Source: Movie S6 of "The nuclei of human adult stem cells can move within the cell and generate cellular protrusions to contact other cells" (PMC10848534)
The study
The authors culture human bone marrow-derived mesenchymal stem cells (hBM-MSCs) from healthy donors, place them in neural induction medium (serum-free, with retinoic acid and dibutyryl cAMP), and film the shape and position of the nuclei in the cells they call hBM-MSC-derived intermediate cells.

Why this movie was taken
It is one of three companion movies, one per nuclear shape class; this one is for a nucleus the authors class as lobed. Single panel: grey transmitted-light image (phase contrast in the paper) overlaid with green H2B-eGFP, a histone fusion that labels chromatin. Only transfected cells are green. Widefield microscope, 40X objective, one image every 10 min, within the first 70 h of induction. White arrows were added by the authors; the caption says arrows mark cell body projections. No clock or scale bar is visible in the frames checked, many video frames are repeats, and the exact start time is not given.

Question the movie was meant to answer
How do the position of the nucleus and the position of the cell body and its projections compare over time?

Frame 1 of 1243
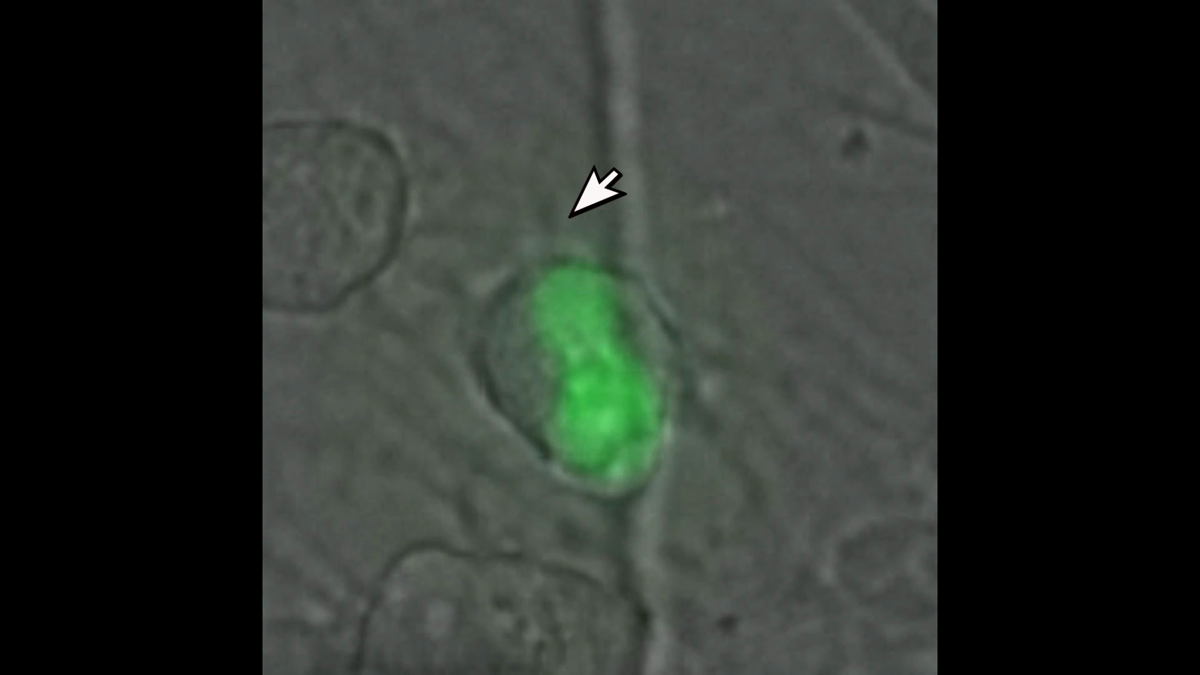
This human marrow stromal cell has been pushed toward a neural-like form by serum-free medium with retinoic acid and dibutyryl cAMP. MSCs in ordinary culture are usually flat and spread, their nuclei stretched by actin stress fibres and linked through LINC complexes to actin and microtubules, with lamins setting how readily the nucleus bends. When adhesion and contractility fall, the body can retract and the nucleus can fold or be pushed aside. The movie asks whether the nucleus's position tracks the body and the projections it extends.

The cell is already compact: a sharply outlined ovoid body, with two similarly retracted, unlabelled neighbours nearby. H2B-eGFP shows one continuous chromatin mass with a shallow waist between two broad lobes, so the nucleus is indented but not divided. It spans nearly the whole long axis of the body and sits off-centre, leaving most of the visible cytoplasm along one flank. The lobe farther from the arrow is larger and brighter with patchy signal, which may mean denser chromatin or simply a thicker or better-focused region. The authors' arrow marks a projection at the opposite end, next to the dimmer lobe, but it is barely resolved here. One frame cannot show whether cytoskeletal force or crowding within the small body shaped this nucleus.

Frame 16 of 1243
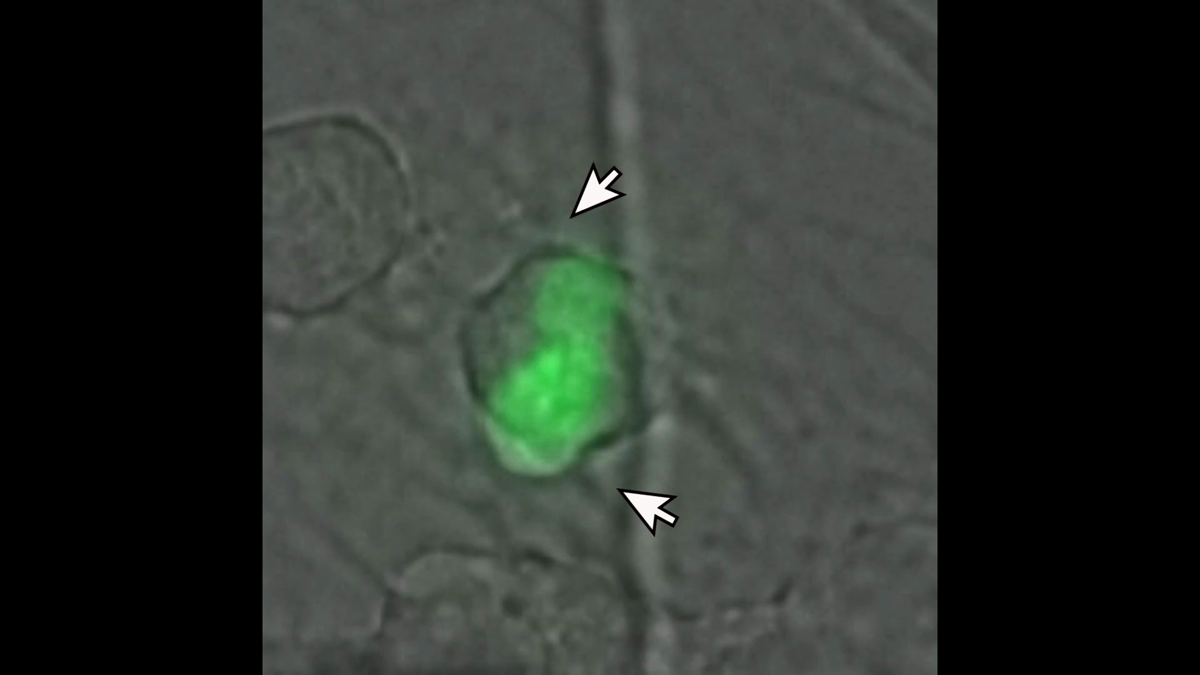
The nucleus is mobile inside this compact cell: its larger lobe has swung across the far end of the body, toward the flank that held most of the cytoplasm, while the dimmer lobe stayed near the first projection and shifted slightly the other way. The body retracted along the side the lobe left and now bulges around its tip, so nuclear and body movements are at least partly coupled. H2B-eGFP remains one continuous mass, but its indentation is now deepest on the side facing the main cytoplasmic pocket, so the nucleus is bending as well as turning; some out-of-plane rotation could contribute.

The authors mark a second projection near a newly angular corner beside the large lobe. That lobe moved away from this site, so it does not simply follow the projection. In other cells, dynein and kinesin turn nuclei through LINC complexes; here, uneven cortical contraction pushing a soft nucleus is equally possible.

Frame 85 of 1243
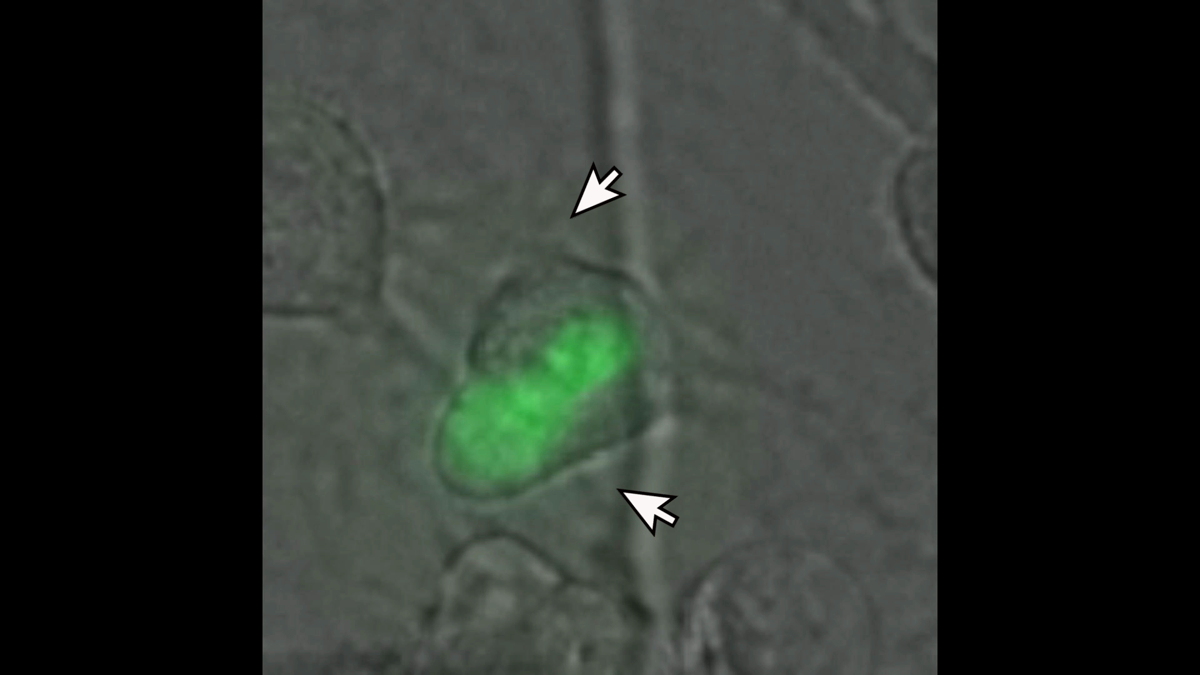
The cell has pushed its nucleus away from both marked projections, and the body has reshaped around it. The larger lobe did not move there steadily: it swung outward, partly returned, then swung out again, and it now fills a rounded bulge with almost no cytoplasm beyond its tip. The smaller lobe, long held against the cortex near the first projection, withdrew only at the end of this interval, opening an organelle-rich-looking cytoplasmic pocket there. The corner near the second projection barely moved, so it is probably an adhesion that anchors the body while the nucleus shifts.

Such back-and-forth motion suggests fluctuating forces, either changing cortical tension or competing microtubule motors; the movie cannot separate them. The waist has sharpened, but chromatin remains continuous. The smaller lobe is now compact and as bright as the larger one or brighter, which makes lobe thickness, tilt or focus a better explanation for the earlier brightness difference than a fixed difference in chromatin density.

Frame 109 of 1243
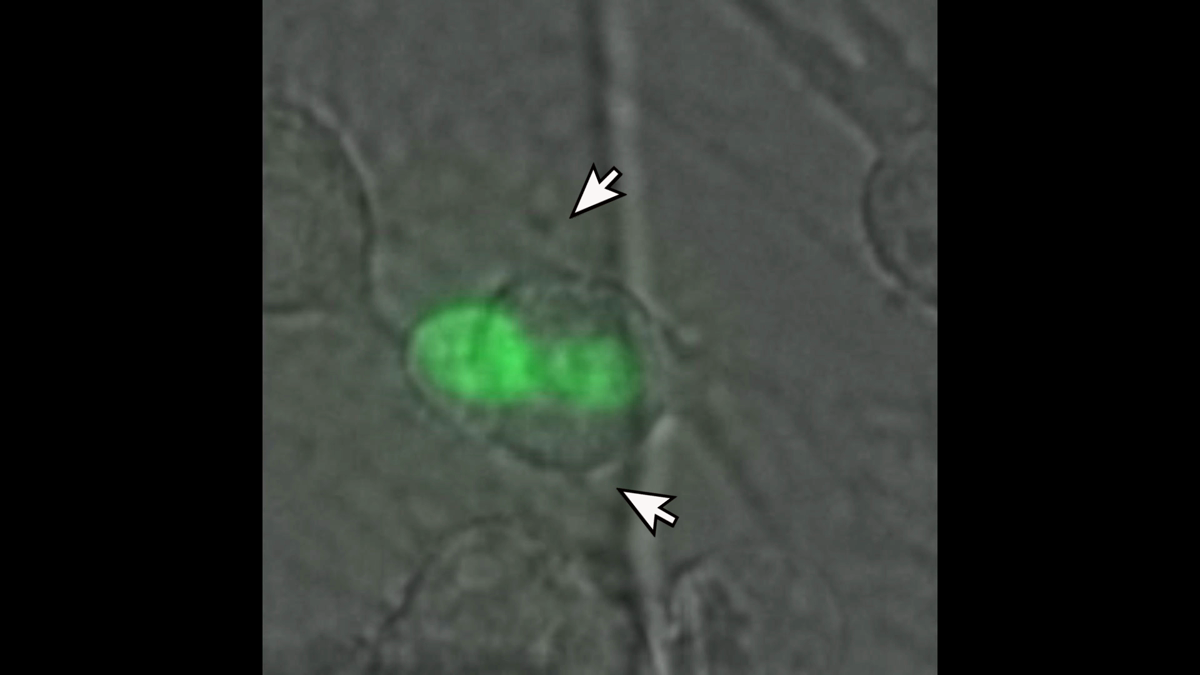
The cell is now rotating its nucleus about the smaller lobe. That lobe stays near the same flank of the body, while the larger lobe sweeps around the opposite side, away from the second projection. The nuclear angle changes little at first; most of the turn comes late.

Before that turn, the body rounds up around the smaller lobe and leaves the larger one jutting out under a barely visible margin. A broader outline and some cytoplasm later enclose it again, so the body appears to reshape after the nucleus moves. H2B-eGFP still bridges the two lobes, but the waist is tighter and lies near the body's dark edge. A contractile cortical neck could be squeezing it there, although the lobe may simply lie above or below that edge.

The corner near the second projection has softened, weakening my suggestion of a fixed anchor. The larger lobe protrudes toward neither arrow, so these projections do not predict its position. Cortical squeezing or motor-driven torque could both explain the swing.

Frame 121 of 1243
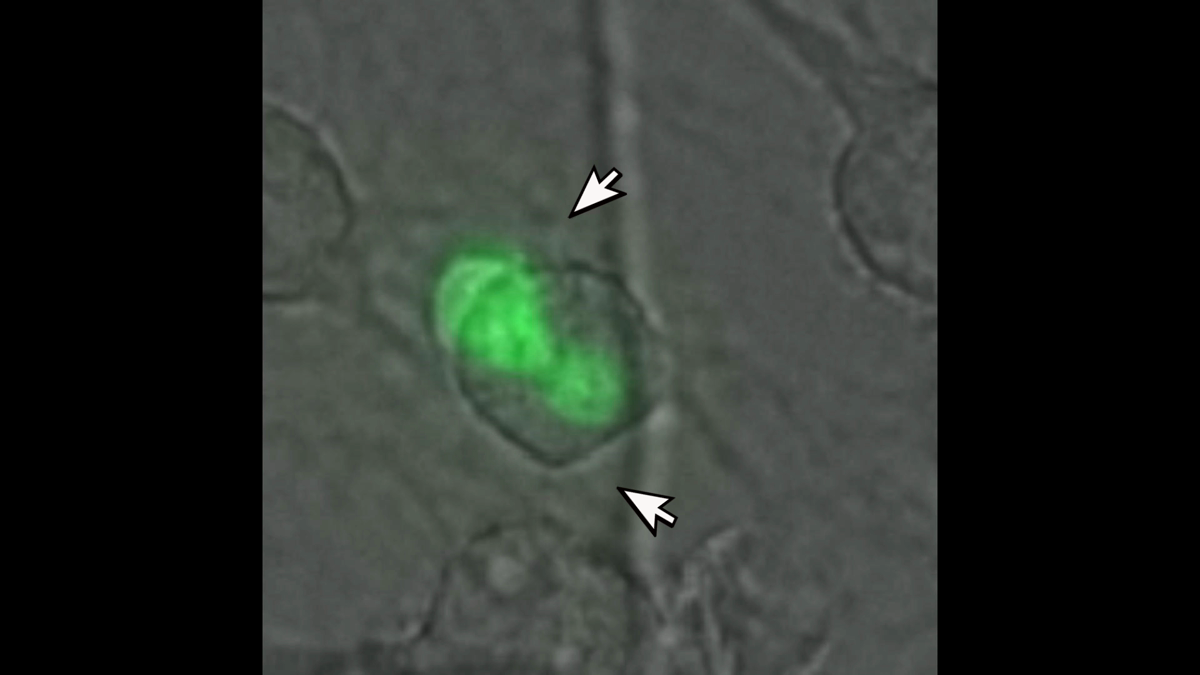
The cell keeps turning its nucleus in the same direction, with the larger lobe swinging toward the first projection and the smaller one shifting slightly toward the second. Because the lobes move in opposite directions, the pivot now lies between the waist and the smaller lobe. As the nucleus turns, the body tightens: the flank the large lobe left draws in, and the margin near the second projection sharpens into a corner again, so tension there seems to rise and fall.

The dark body edge now crosses the large lobe near its tip, well away from the waist, and the chromatin does not narrow where it crosses. This weakens my cortical-neck idea. The waist persists without an edge beside it, so it is probably a fold of the nucleus itself or is held by a perinuclear structure. The lobe's tip may occupy a thin bulge or overlap the edge in depth.

A continued turn suits sustained motor torque or one-sided cortical contraction; neither is labelled.

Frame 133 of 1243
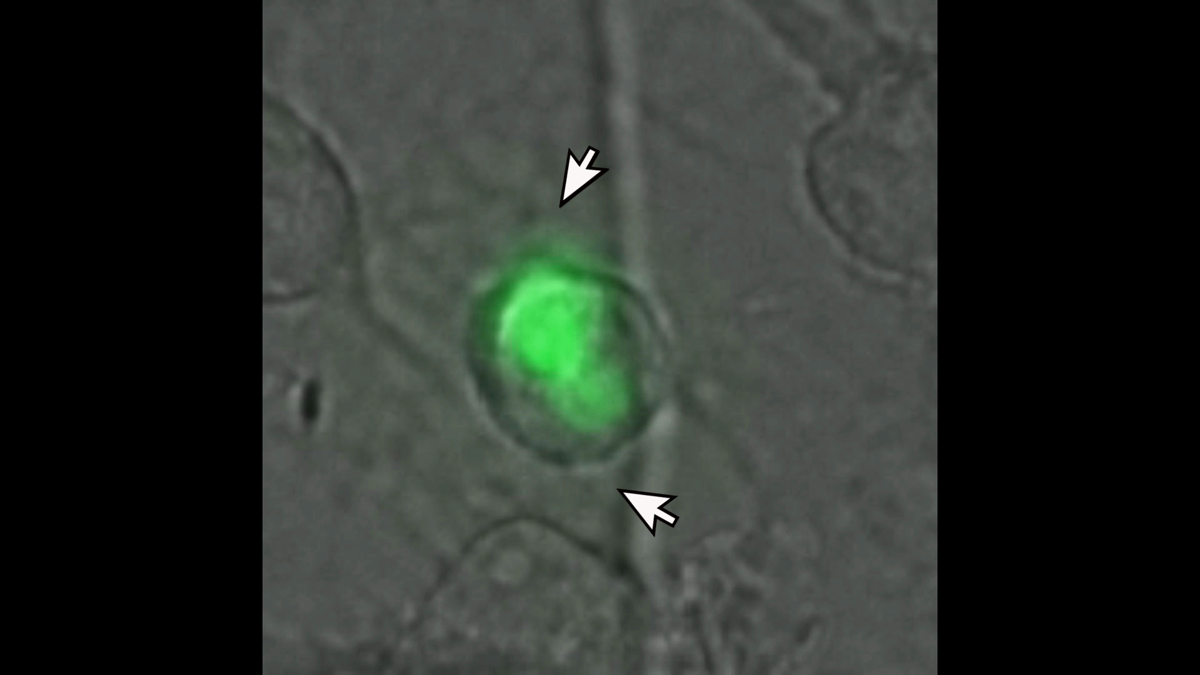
The cell is rounding up and drawing its nucleus back inside the body. The large lobe's bulge is pulled in first, as the corner near the second projection smooths out. The outline then becomes nearly oval, with a rim of cytoplasm outside the lobe. A stronger cortex, weaker adhesion or both could do this. Mitotic rounding is unlikely, because H2B-eGFP still shows a lobed nucleus rather than condensed chromosomes.

The large lobe also keeps turning toward the first projection, while the smaller one barely moves and again serves as the pivot. The lobes now lie closer together, the waist is shallower and the large lobe is brighter. The nucleus has probably tilted or folded as the body thickened, so its apparent shortening need not mean lost volume; a focus change may add to this. Body and nucleus moving inward together favours cortical pushing, though motor torque could still drive the turn. The lobe now points roughly toward the first projection, but after so much swinging this may be a passing alignment.

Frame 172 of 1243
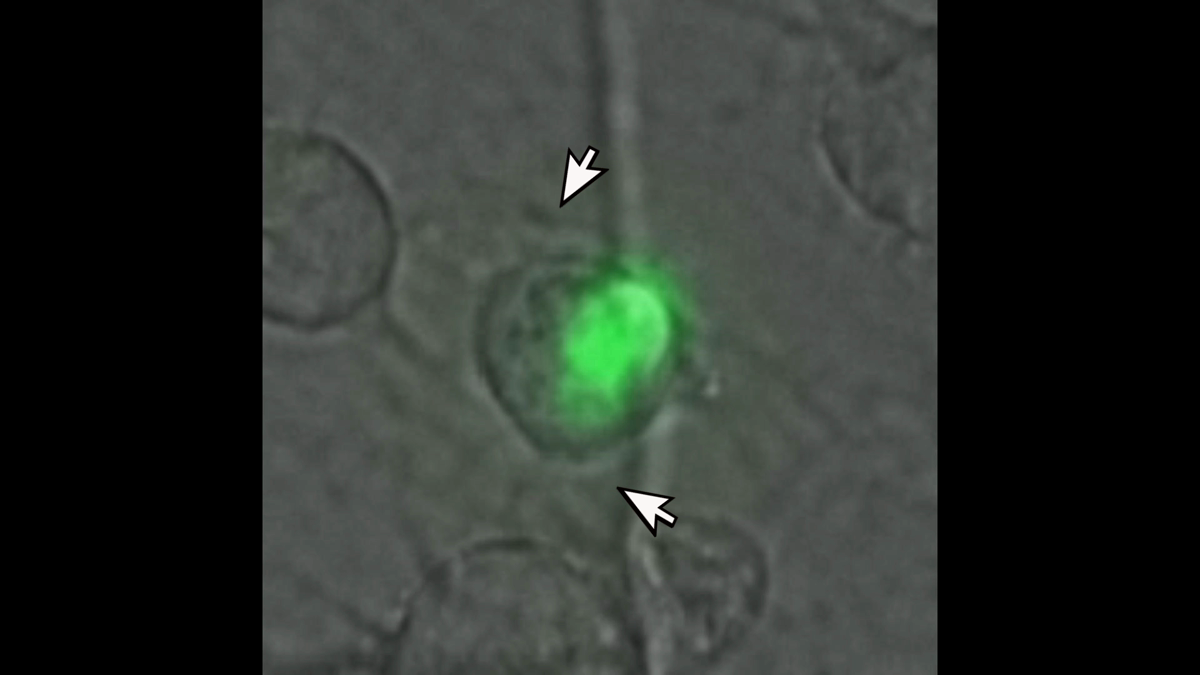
The cell has swung the large nuclear lobe past the first projection to the opposite flank, so the alignment I noted was indeed a passing one. The lobe moves slowly and hesitantly at first, then makes most of its crossing late. The smaller lobe ends almost where it began, again acting as the pivot and possibly tethered there.

Early on, the two lobes briefly overlap into one compact H2B-eGFP mass, then extend again. That quick reversal supports tilting or folding rather than lost volume.

The body alternates between rounded and angular outlines but hardly shifts as the nucleus crosses. Granular cytoplasm fills the flank the lobe leaves, while the opposite margin bulges around it. Cytoplasm and nucleus have therefore exchanged places within a nearly stationary body, which weakens my preference for cortical pushing alone. Microtubule motors or intracellular flow could contribute; neither is labelled.

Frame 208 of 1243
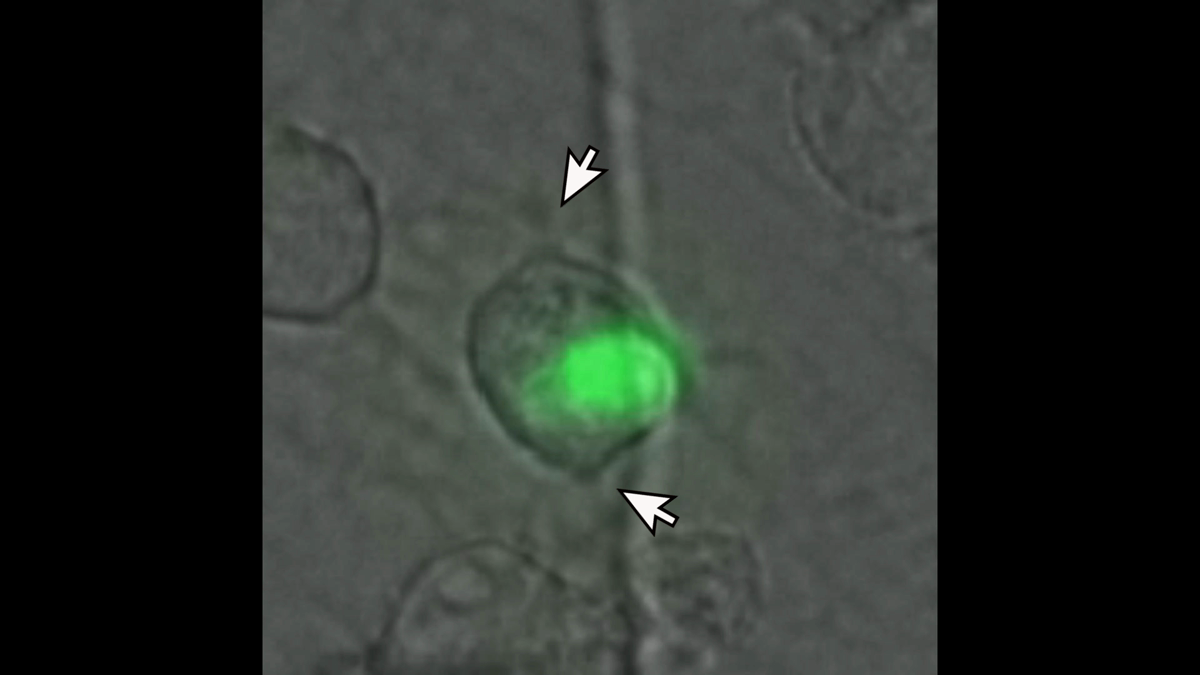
The cell keeps rotating its nucleus in the same direction, now carrying the large lobe away from the first projection and back toward the side of the second. The turn is about 45° in an hour and comes in two bursts separated by a pause. The first coincides with H2B-eGFP gathering into one compact, bright mass; the second follows once the nucleus has lengthened again. The repeat of this compact phase supports reversible tilting or folding, though focus may add to the brightness.

The dim smaller lobe slides sideways toward the opposite flank, so it is not rigidly tethered. The pivot nevertheless stays closer to it than to the large lobe, and the whole nucleus moves toward the second projection by about an eighth of its extended length as it turns. Rotation and displacement together call for more than a torque about a fixed centre: sustained microtubule motor pulling, circulating cytoplasm or a one-sided push could each contribute, and none is labelled.

Granular cytoplasm occupies the region near the first projection as the lobe leaves. The corner near the second projection sharpens, relaxes and sharpens again while the nucleus turns, so local body tension and nuclear rotation are only loosely coupled.

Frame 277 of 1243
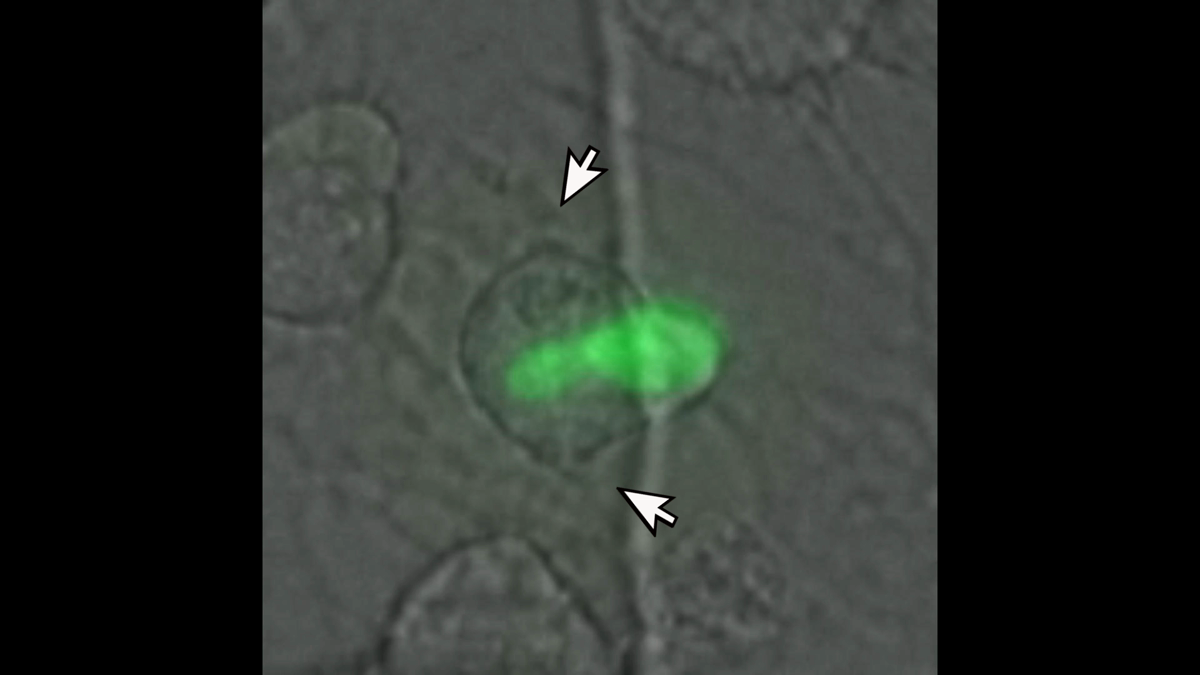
The cell has stopped turning its nucleus steadily and is now stretching it outward. The large lobe first rocks toward the first projection, swings back toward the second, then reverses again, leaving almost no net turn. This weakens my case for a sustained one-way torque; fluctuating or competing forces fit better.

Late in the interval, the large lobe pushes into a bulge beyond the main body while the smaller lobe stays nearly in place. H2B-eGFP changes from a compact, bright mass to a longer, more even one with a clear waist, again suggesting that the nucleus untilts or unfolds. The waist lies inside the body, away from the bulge's neck, which favours a nuclear fold or perinuclear structure over cortical pinching.

The rest of the body hardly moves, and the bulge points toward neither arrow. Cytoplasmic pressure could drive the lobe into a weak patch of cortex, or motors could push it there. A neighbour also develops a smooth, organelle-poor cap, possibly a bleb, so local cortical weakness is plausible.

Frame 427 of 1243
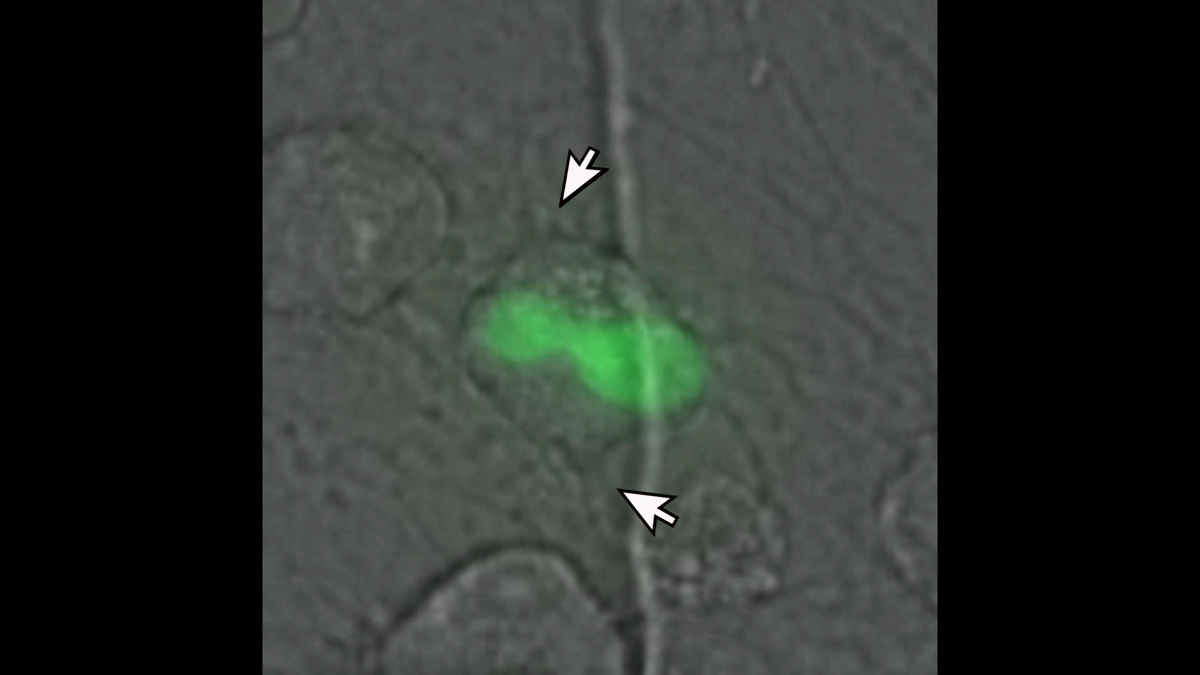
The cell takes its nuclear bulge back into a smoother outline while the nucleus turns. The large lobe first pushes farther out and tilts toward the first projection, then reverses, hesitates, and makes most of its turn toward the second projection late. The smaller lobe swings the opposite way, so the nucleus again pivots near its waist, consistent with torque rather than a push on one lobe.

As it turns, the flanks between body and bulge straighten and the bulge's neck opens out, so the lobe comes to sit in a broad shoulder of the body rather than in a separate protrusion. Falling cortical tension at the neck, or the lobe sliding back inward, could both do this. The margin near the second projection comes to a point, rounds and ends with a faint taper. The body edge also loses dark contrast at the end, but it fades and sharpens from image to image with the focal plane, so it does not show that the cell spreads or thins.

H2B-eGFP shows the smaller lobe becoming rounder and wider, probably because it flattens or untilts, while the waist persists without a neck around it, further supporting an intrinsic fold. The nucleus still lies across the line joining the two projections, so its movement has not aligned it with them.

